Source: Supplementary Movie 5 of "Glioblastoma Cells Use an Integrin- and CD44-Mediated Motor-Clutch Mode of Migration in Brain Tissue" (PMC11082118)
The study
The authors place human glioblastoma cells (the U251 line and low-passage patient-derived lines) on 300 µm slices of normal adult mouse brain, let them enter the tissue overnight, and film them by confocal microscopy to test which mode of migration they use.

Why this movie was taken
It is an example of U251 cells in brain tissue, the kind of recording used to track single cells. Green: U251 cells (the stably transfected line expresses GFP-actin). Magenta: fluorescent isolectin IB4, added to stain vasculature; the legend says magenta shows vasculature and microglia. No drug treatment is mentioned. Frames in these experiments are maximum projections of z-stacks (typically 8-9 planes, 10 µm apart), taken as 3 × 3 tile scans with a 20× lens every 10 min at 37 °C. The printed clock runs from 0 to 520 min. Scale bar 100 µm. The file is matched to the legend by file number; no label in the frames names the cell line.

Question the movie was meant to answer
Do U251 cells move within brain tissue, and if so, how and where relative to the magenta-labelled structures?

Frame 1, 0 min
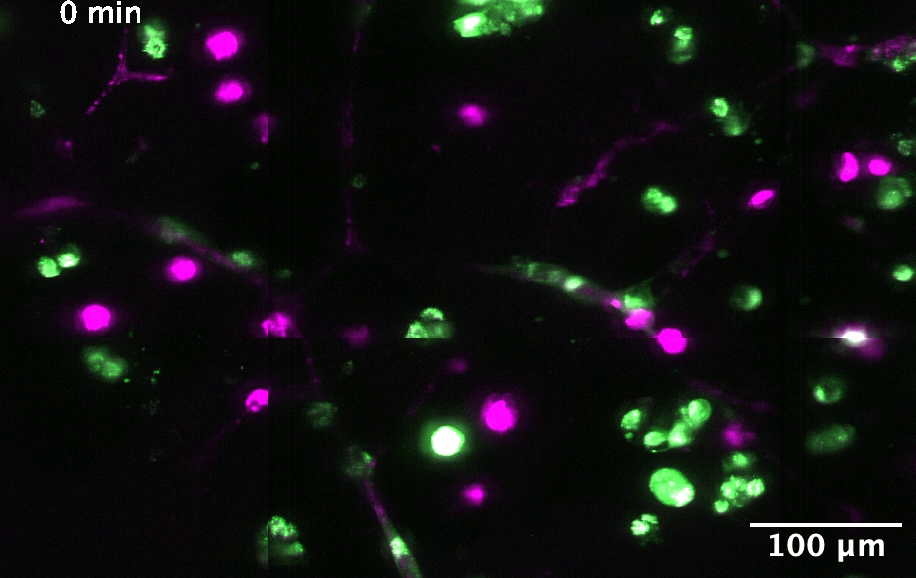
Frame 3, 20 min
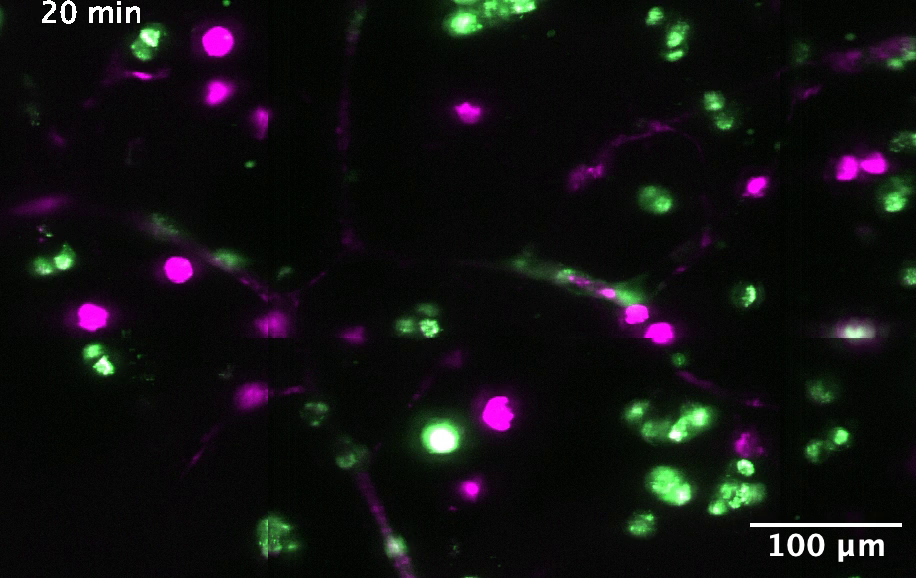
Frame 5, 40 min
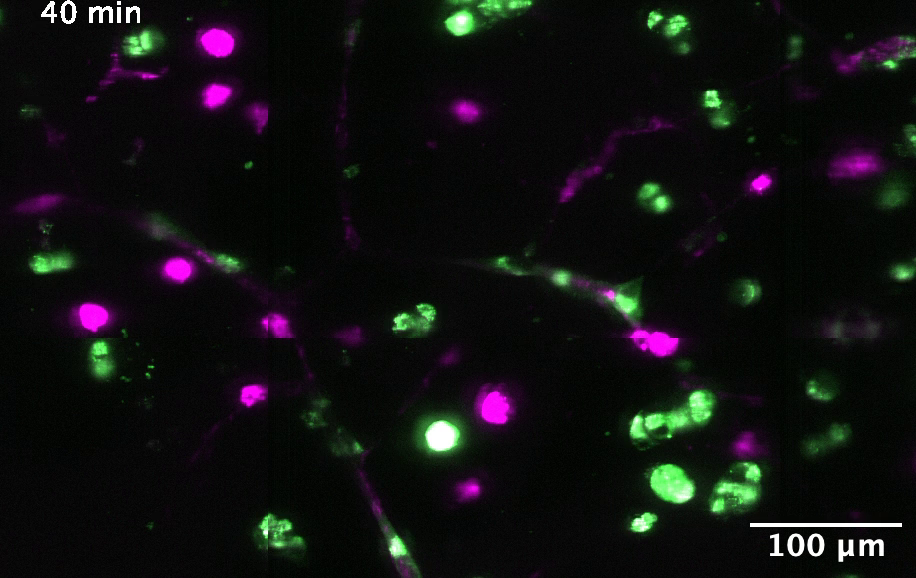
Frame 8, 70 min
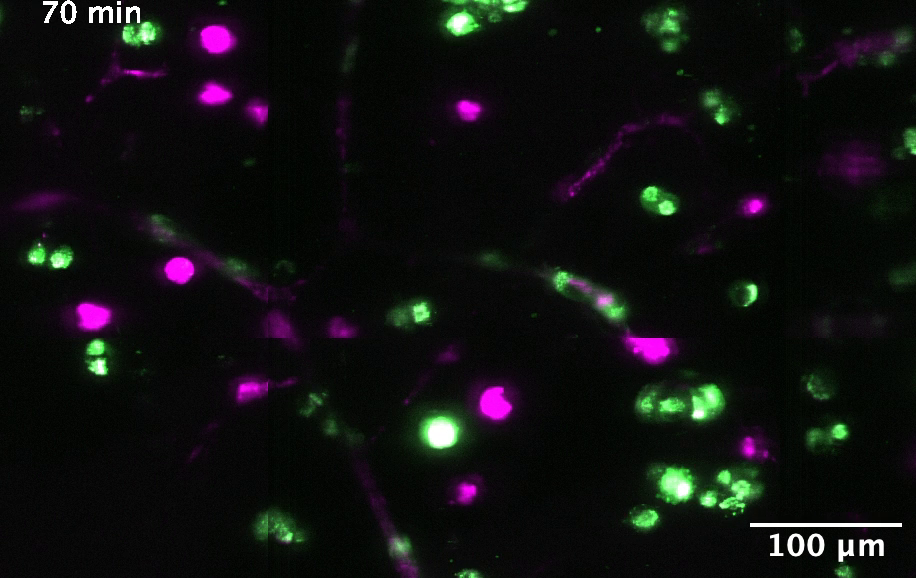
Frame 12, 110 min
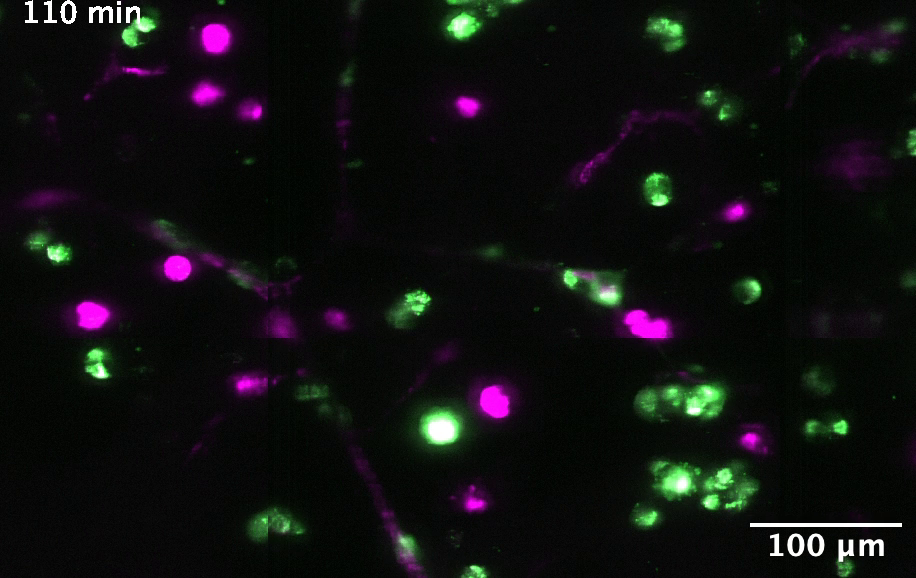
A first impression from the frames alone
A vessel strand bends and straightens again over hours with no tumour cell visible at its moving tip. The free-looking lower tip moves roughly 15-20 µm inward and toward the strand's other end by about 180-240 min, when the strand is hooked. It then returns and goes beyond its start by about 430-520 min, when the strand is nearly straight. Neighbouring cells do not make the same excursion. Tumour cells lie near the upper end, but none is seen at the tip. Remote pulling through the vessel network, contraction by pericytes, an unlabelled cell, or slice relaxation could explain it; a reversal argues against simple one-way relaxation.

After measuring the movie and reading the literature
Faint green objects accompany a back-and-forth capillary strand
One short piece of brain capillary really does draw back by about 20 µm and return over several hours, but its moving end is not free of tumour-cell label: very dim green objects, possibly tumour cells or pieces of them, travel along it and one reaches its tip, so this may simply be the vessel deformation by migrating tumour cells that is already known.

What cannot be tested comes first: there is no tumour-free slice, myosin inhibitor, pericyte label or depth information, so the cause of the motion stays inferred. Everything below concerns one strand and one cycle.

The motion is real. Relative to neighbouring bodies, the strand's lower end withdraws 18-20 µm between about 80 and 150 min, holds until 300 min, returns by 350 min and overshoots by about 20 µm at 430-440 min; 0 of 16 neighbours do the same. The upper end is nearly fixed. End-to-end length falls from about 119 to below 100 and rises to 131 µm, with little change in arc/chord outside two likely tracing errors, so this is shortening and re-lengthening more than bending. Granules of the lower half move with the tip. The strand's total magenta falls to 0.54-0.71 by the end, so bleaching or focus loss is also present.

The premise of a free tip without tumour label fails. In the first 50 min a thin lectin-positive thread joins it to the tumour-bearing vessel below. With green raised, three dim objects are followed on or beside the strand; one reaches within 4-7 µm of the tip by 160-170 min. Started at random dark places, the same tracker produced comparable dim tracks in 3/133, 3/174 and 7/216 cases. The object reaching the tip lies where magenta is weak, so it is not bleed-through; for the other two the separation is less clean. Dim U251 cells, fragments and host cells carrying GFP cannot be told apart.

The likeliest account, about 60%, is that these objects deform the strand as tumour cells are known to do. Positions of all three correlate with the tip (0.84-0.98), but step correlations peak at zero lag, as passive riding or shared jitter would also give. One object climbed about 11 µm between 40 and 70 min without drawing the tip after it, and another keeps a constant distance. Loss of tension in the link to the lower vessel is therefore a serious rival (about 20%). Pericyte contraction and depth tilt remain open.

The cycle was seen in 0 of 5 other movies; vessels are displaced near tumour cells in 3 of 5, and nodules tracked in two of these do not return. All six source figures were viewed; none plots this strand or a reversible cycle. The nearest paper, from the same lab, reports pulling at 4.2 nm/s, relaxation at 3.8 nm/s and pushing by 2 of 8 U251 cells; the rates here are 4-5 nm/s. What is left as new is one capillary shortening and overshooting over 9 h with only faint objects on it. I score it as a new case of a known kind.

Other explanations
1) Loss then regain of tension through the thin link, driven by the large bright U251 cell sliding off the lower junction: compatible with the thread seen at 0-50 min and then lost from view, just before the inward stroke, and with A's climb not moving the tip at 40-70 min; does not alone explain the overshoot. The dim objects would then be passengers. About 20% alone. 2) Contraction of a pericyte or other unlabelled host cell: would fit axial shortening and thickening; untestable without labels. About 10%. 3) Tilt in depth or focus: a 20% projected shortening needs about 35 degrees of tilt; the strand shows no evident blur by eye, but sharpness was not measured and the projections carry no depth. About 6%. 4) Slice drift, relaxation or stitching: 0 of 16 neighbours share the cycle. About 4%. 5) The dim green objects are host phagocytes with GFP or autofluorescence: not excluded; part of the identity uncertainty.

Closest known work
Nearest: PMC6818150 (opened by keyword passages): same lab, U251 GFP-actin in mouse brain slices; 6 of 8 cells pull vessels at the leading edge at 4.2 nm/s with trailing-edge relaxation at 3.8 nm/s, 2 of 8 push. Same: system, rates, load and recovery. Left as new: one strand that shortens axially, re-extends past its start over 9 h, with only very dim green objects on it. PMC4102477 (opened by passages): glioblastoma cells pull and kink slice vessels within 15 h and alter pericyte contractility; gives the pericyte rival a basis, no cyclic strand motion in the passages read. PMC11082118 (source, opened): vessel pulling as above.

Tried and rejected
First reference tracking used wrong seed positions, redone in a check. Segmented strand breaks in two after 330 min, so its upper-end values there were dropped. Integrated magenta of the strand falls to 0.54-0.71 of its start by the end, so bleaching or focus loss is present; the tip still re-extends while dimming. Chained kymograph correlation drifts: mid-strand points end 10-33 µm low and the starts at 53-79 µm do not move monotonically, so it supports only the early inward stroke near the tip. First random-line null was uninformative: lines crossed bright cells and 7 of 25 scored as high as or higher than B's segment (10 of 13 frames); replaced by the tracker null of a check (2-3% of dim tracks pass). Lagged step correlation found no lead by any object. Nodule traces in movies 1 and 4 unreliable.

